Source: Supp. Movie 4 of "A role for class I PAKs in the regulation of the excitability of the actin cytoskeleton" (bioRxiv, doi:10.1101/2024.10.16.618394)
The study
PAKs are kinases that act downstream of the small GTPases Rac and Cdc42. The authors block PAK kinase activity in mouse embryonic fibroblasts (MEFs), with small-molecule inhibitors or by expressing mutant or truncated PAK1, and examine the actin cytoskeleton.

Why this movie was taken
It belongs to the part describing how actin behaves over time in such cells. Live MEFs express GFP-PAK1 Δkin ("PAK1 dKin", PAK1 without its kinase domain) and mApple-LifeAct, which marks filamentous actin. No inhibitor is mentioned for this movie. Imaging is by TIRF microscopy, which shows mainly the ventral side of the cell, next to the glass; live imaging used fibronectin-coated glass. Left panel: merge, PAK1 dKin green and LifeAct magenta. Middle: PAK1 dKin alone. Right: LifeAct alone. The printed clock runs from 0 to 19 min over 60 frames; the exact frame interval is not stated. Scale bar 10 µm.

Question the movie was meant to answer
How are the truncated PAK1 and actin distributed relative to each other at the ventral surface, and does either distribution change over time?

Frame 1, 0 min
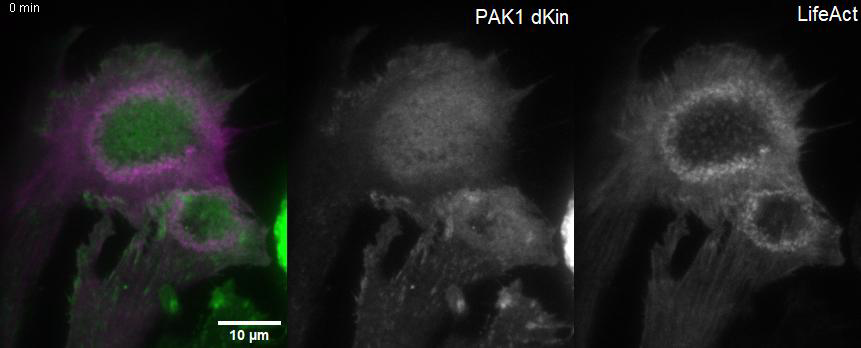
These fibroblasts grip fibronectin through integrin adhesions, while Rac and Cdc42 direct actin assembly at the membrane. PAK1 normally binds the active GTPases, opens, and phosphorylates regulators of actin and adhesion. Truncated PAK1 cannot phosphorylate, but should keep its GTPase-binding and adaptor-binding regions. It can therefore still be recruited, and probably restrains endogenous PAK through its autoinhibitory segment. The experiment asks where this protein sits relative to ventral actin, and whether either pattern moves.

At the start, F-actin is organised into two closed belts, one about 19 by 13 µm from crest to crest and a smaller one of about 11 by 9 µm beside it, each made of fine puncta around an actin-poor interior. PAK1 dKin is diffuse and fills the larger interior, but it does not stop at the actin: it stays high under the inner side of the belt and falls by half only at about the actin crest or just outside it. The belt therefore marks the border of a PAK1 dKin-rich domain. The smaller interior also contains PAK1 dKin, less evenly, and here it runs under the crest almost undiminished. Around the smaller belt and along nearby edges, PAK1 dKin also marks elongated streaks resembling focal adhesions, near the ends of thin stress fibres.

The belts could be ventral actin waves, with membrane inside them in a different signalling state, or stable podosome-like structures. In Dictyostelium, circular actin waves form at the border of PIP3-rich membrane [PMC2851664]. The interior signal might instead partly reflect cytoplasm or closer contact with the glass. A single frame cannot separate these; movement of the belts would favour waves.

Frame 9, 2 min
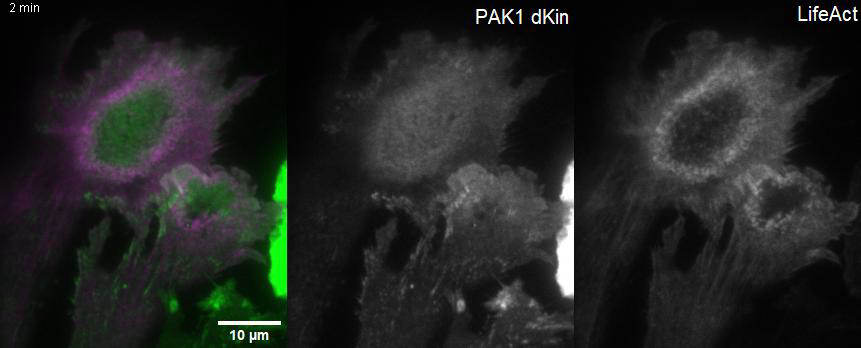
Both actin belts are being rebuilt within two minutes, so they are not fixed structures. The larger belt closes in by about 4-5 µm on the flank facing the open glass, while the opposite side moves outward by about 1 µm, leaving a narrower, tilted interior; its puncta spread into a broader, less sharp band. The smaller belt shrinks and becomes ragged as the arc toward its cell body moves inward, and its centre shifts about 3 µm toward the larger-belt cell. Its F-actin probably assembles on one side while older filaments are lost on the other. This fits waves, or podosome-like puncta that turn over quickly, but neither belt has yet travelled across its cell. PAK1 dKin keeps filling both interiors and the inner side of both belts as they reshape, so its pattern is coupled to the actin pattern, though closer contact with the glass could still contribute.

Meanwhile the cell with the smaller belt pushes out rounded lamellipodial lobes toward the larger-belt region, and its free margin ahead of the belt advances about 2 µm. In the lobes PAK1 dKin and LifeAct overlap, with no actin-poor interior. Active Rac probably drives these lobes and recruits the truncated protein, although folded membrane could raise both signals. The adhesion-like streaks nearby largely persist.

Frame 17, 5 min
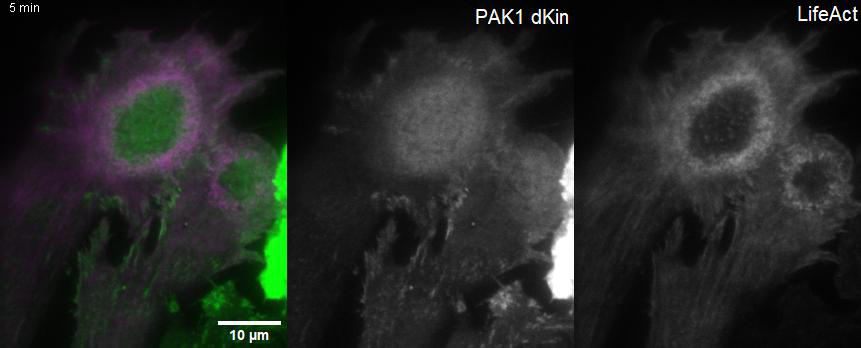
The smaller actin belt now travels as a wave and its cell edge advances with it. Its centre moves about 6 µm away from the adhesion-marked flank, most of it between 3 and 5 min, after which the belt is rounder. The free margin ahead also moves out by about 6 µm, and the leading actin crest stays some 3 µm behind it throughout, so the wave probably supplies assembly that pushes the edge rather than crossing a still cell. The larger belt shifts about 3-4 µm in roughly the same direction and becomes rounder, and the two centres stay about 16 µm apart. The adhesion-like streaks stay in place, so this is not whole-field drift; F-actin probably assembles on the advancing side and disassembles behind. Mobile podosome rosettes remain possible.

PAK1 dKin moves with the belts. It still fills the larger interior up to the actin crest, and around the smaller belt it forms a broader patch that runs through the leading arc to the advancing cell edge, but drops behind the trailing arc. The lamellipodial lobe facing the larger belt dims, then disappears, consistent with withdrawal or lifting from the glass. PAK1 dKin falls there while persisting at adhesions, suggesting a mobile membrane-associated pool and a steadier adhesion pool.

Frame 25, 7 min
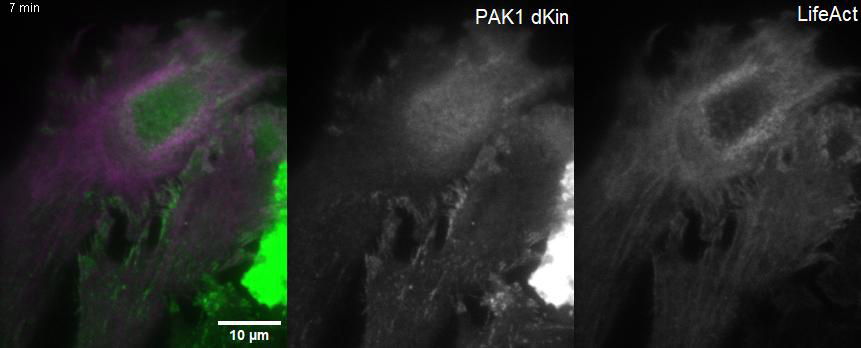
The smaller actin belt keeps travelling at its cell's advancing front, and the larger belt leaves part of its F-actin behind. The smaller belt moves a further 6 µm or so, about two thirds of it after 6 min, and shrinks. The margin ahead of it advances by another 6 µm or more, reaching the limit of the imaged area, so this cell has extended by about 14 µm since the start, at roughly 2 µm/min, with the belt just behind its edge. The PAK1 dKin patch moves with that front. Behind it, PAK1 dKin is low but LifeAct still resolves thin stress fibres, so the membrane there has probably not lifted from the glass. This favours true redistribution of the protein, perhaps following active GTPase or membrane signals, over a contact effect.

The larger belt's interior contracts and becomes angular, bounded by straighter F-actin bands, while a fainter arc separates outward on the flank away from the smaller belt. This could be an outward-moving second wave or older actin left behind; PAK1 dKin is intermediate between arc and belt.

Adhesion-like streaks persist, and the adjoining PAK1 dKin-marked edge extends in small lobes along the boundary near the larger belt, suggesting renewed local protrusion.

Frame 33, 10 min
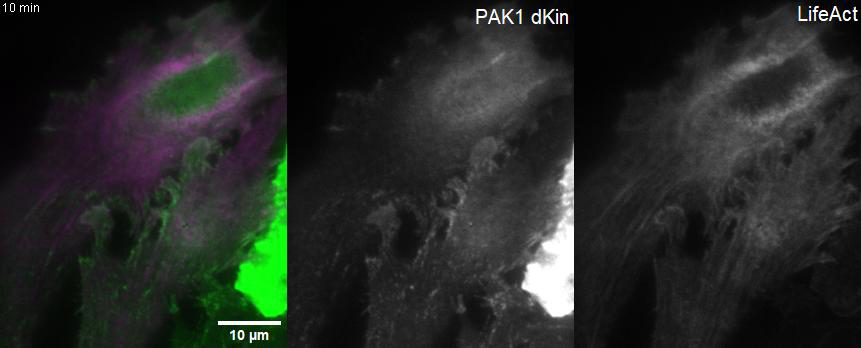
The smaller actin belt fades out of view, and the same cell soon starts a new ventral actin patch. By about 8 min the belt and its PAK1 dKin patch have dimmed at the limit of the imaged area, so whether the wave died or continued beyond it cannot be told. The front it pushed out remains extended until 10 min, but gaps open along the boundary with the larger-belt cell, where the edge becomes scalloped. From 8 to 9 min, PAK1 dKin rises in a broad area near the adhesion-marked flank, LifeAct rises with it, and by 10 min F-actin puncta gather within the area. The two overlap here, so an actin-poor interior probably develops only as a wave opens into a belt. Renewed assembly fits an excitable system that recovers, although one start cannot prove this.

The larger belt shifts about 6 µm away from the fainter arc, while its interior narrows and then lengthens. PAK1 dKin still fills that interior, and the arc becomes diffuse, more like decaying actin than a second wave.

PAK1 dKin-marked lobes broaden along the facing edge and beside the cell-free gap, where LifeAct also marks the rounded tip, consistent with local Rac-driven protrusion.

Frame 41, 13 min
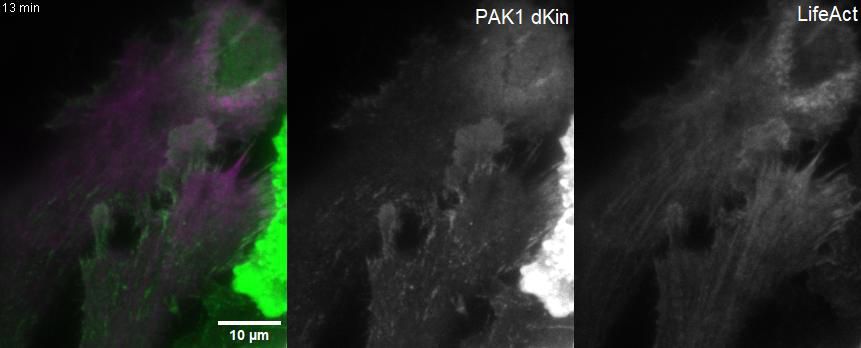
The front that the first wave pushed out now collapses. The free margin of the adhesion-marked neighbour holds until about 10 min, then withdraws by some 9 µm, mostly before 12 min, leaving a pointed process by 12-13 min. Over the same period its new actin patch fails to open into a belt: PAK1 dKin falls back to its earlier level between 11 and 12 min, and the puncta give way to denser stress fibres that converge on the withdrawing margin. Loss of Rac signalling with a gain in myosin contraction probably explains all three changes. This start therefore looks abortive, weakening the earlier idea of full recovery.

The larger actin belt keeps travelling, now about 8-10 µm farther from this neighbour. Its interior first narrows to a slit, then reopens into a rounder area bounded by broad, punctate F-actin. PAK1 dKin follows and falls behind it, where LifeAct still shows stress fibres, again favouring redistribution over loss of contact.

On the facing edge, a lobe spreads to about 8 µm wide, fastest before 12 min. PAK1 dKin fills it together with LifeAct, while adhesion-like streaks line its base, suggesting Rac-driven lamellipodial spreading anchored by adhesions behind. The lobe beside the gap instead narrows.

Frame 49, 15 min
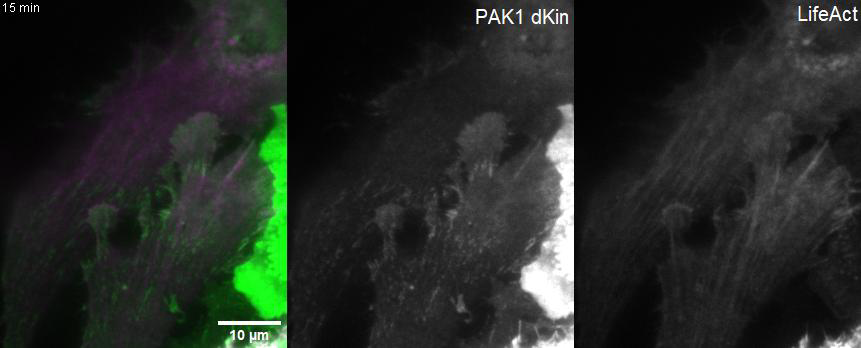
The larger actin belt keeps moving away from the adhesion-marked neighbour as it weakens: its near arc recedes about 6 µm, thins by 14 min, then becomes a fainter, broader band. PAK1 dKin falls with it, while stress fibres persist behind. Assembly probably no longer keeps pace with disassembly, although part of the belt now lies outside the field.

In the neighbour, PAK1 dKin rises again across the stress-fibre region, mainly after 14 min. The fibres lose contrast, and the withdrawn margin re-advances, filling the space up to the pointed process. Local Rac activity has probably recovered, countering contraction. This restores some support for excitable cycling, but no new belt has formed.

On the facing edge, the lobe gains only about 1 µm and becomes fan-shaped as its flank withdraws. PAK1 dKin-marked adhesions stay at its base, where stress fibres now converge, probably anchoring it. The lobe beside the gap re-expands at its tip, so its earlier narrowing was temporary.

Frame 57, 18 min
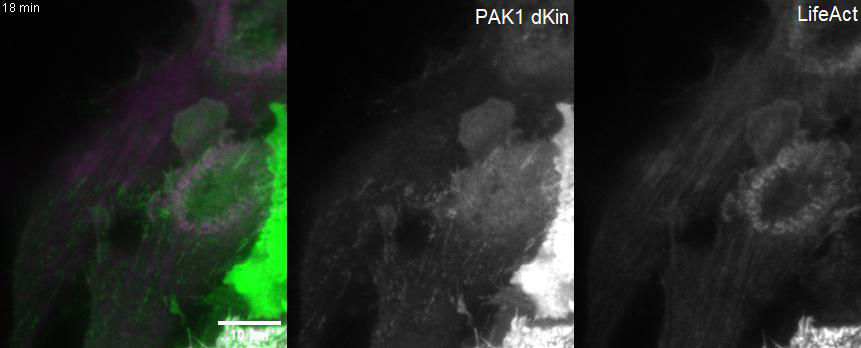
The adhesion-marked neighbour completes a second round of ventral actin assembly, supporting excitability more strongly than its failed start. PAK1 dKin spreads first, then F-actin puncta gather within it by 16 min, their centre clears, and a closed belt appears by 17 min. The belt then grows unevenly, from roughly 13 by 8 µm to 15 by 9.5 µm between crests by 18 min: it extends toward the facing margin and the free edge, while the arc toward the cell body hardly moves. Assembly therefore probably advances mainly on the edge-facing side while filaments disassemble inside. PAK1 dKin fills the interior and is at least as high under the belt crest, falling only about 2 µm outside it; the actin-poor interior therefore arises from actin clearing, and recruitment appears to precede assembly.

As the belt spreads, the thick stress fibres there disappear, perhaps because the wave competes for actin or lowers contractility. Adhesion-like streaks fade at the base of the large lobe, which nevertheless persists, while the lobe beside the gap withdraws.

The larger belt's near arc stops receding and becomes a broad, patchy band that stays punctate in part and dims elsewhere. PAK1 dKin inside changes little, so this wave neither clearly recovers nor ends in view.

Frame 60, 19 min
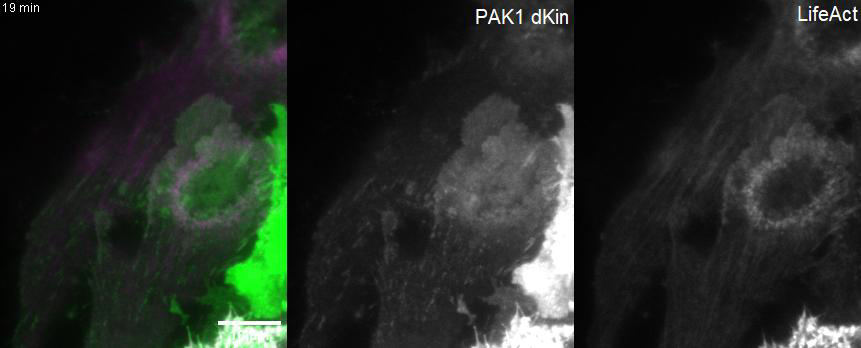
The adhesion-marked neighbour again protrudes where a ventral wave nears its edge. As the belt approaches the facing margin, that margin advances about 2-3 µm, and overlapping rounded lobes spread toward the older lobe's base. PAK1 dKin fills them with weaker LifeAct beyond the belt, so the wave probably delivers Rac activity and actin assembly to the edge. This resembles the first wave, which travelled just behind an advancing front; whether this protrusion also collapses once its wave has gone is not yet visible. The older lobe loses LifeAct contrast, but PAK1 dKin persists there.

The belt itself expands little, while its interior widens and clears of F-actin. PAK1 dKin remains inside but becomes patchier, with comparable or higher levels at the belt and in the new protrusions. This supports actin clearing as the source of the actin-poor interior, and recruitment that extends ahead of the dense F-actin.

Meanwhile, the larger belt's near arc recedes by about 1 µm and blurs in part, and PAK1 dKin there changes little.

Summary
These fibroblasts assemble ventral F-actin into closed, punctate belts that travel, probably by assembling filaments on one side and losing them on the other. At 0 min one cell carries a belt of about 19 by 13 µm and its neighbour a smaller one. PAK1 dKin, which should still bind active Rac or Cdc42, fills both interiors and reaches under the belts. From 0 to 7 min the smaller belt travels just behind its cell's free margin, which advances about 14 µm; the belt fades at the limit of the imaged area by about 8 min. The larger belt elongates, moves away from the neighbour and is leaving the field by 15 min, taking its PAK1 dKin with it while stress fibres remain behind. The neighbour makes an abortive actin patch near 10 min; as its PAK1 dKin falls, the extended margin withdraws by about 9 µm and stress fibres thicken. PAK1 dKin rises there again after 14 min, and a new belt closes by 17 min, reaches about 15 µm by 18 min and is accompanied by edge protrusion by 19 min. A second, steadier PAK1 dKin pool marks adhesion-like streaks, and lamellipodial lobes contain both probes. The repeated assembly suggests an excitable system.

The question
The movie answers this partly. Both distributions clearly change, and they change together. PAK1 dKin forms broad domains with F-actin belts at their borders: it is high in the actin-poor interior, continues under the inner side of the belt and falls at or just outside the actin crest (0 to 7 min), or up to 2 µm beyond it in the new belt (18 to 19 min). The two are therefore not mutually exclusive; the contrast arises because actin clears inside. The domains follow the moving belts, and PAK1 dKin also overlaps actin in the early patch (10 min) and in lobes (15 min). Another movie of this study shows a BTK PH probe, which reports PIP3, filling actin-bounded areas in a similar way, and in Dictyostelium circular actin waves form at the border of PIP3-rich membrane [PMC2851664]. Adhesion-like streaks are steadier, though some fade. Without a membrane or cytosolic reference, closer contact with the glass cannot be excluded. With no control cells here, the movie cannot show that PAK1 dKin causes the waves.

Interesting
1. PAK1 dKin rises before the second belt's F-actin gathers (14 to 16 min). GTPase activation may precede assembly. Confidence is low to moderate: stress fibres could hide early puncta, and in the abortive start the two rose nearly together. Test: image Rac and Cdc42 biosensors with a membrane marker, and a GTPase-binding-deficient PAK1 dKin, at shorter intervals.

2. Thick stress fibres give way as the second belt spreads (15 to 19 min), while streaks fade at the older lobe's base. The wave may compete for actin or lower contractility. The study also reports waves reorganising stress fibres under a PAK inhibitor. The loss is clear, the cause uncertain. Test: image myosin II and paxillin during waves, then inhibit ROCK or Arp2/3.

3. The neighbour's margin advances while a belt travels behind it (0 to 7 min), collapses 2 to 4 min after that belt has left view (10 to 12 min), and protrudes again beside the second belt (19 min). Waves may sustain protrusion, with contraction taking over when PAK1 dKin and its presumed GTPase signal fall. Confidence is moderate for the timing, low for the cause. Test: track margin, belt and myosin II in many isolated cells, and start or stop waves locally with photoactivatable Rac.

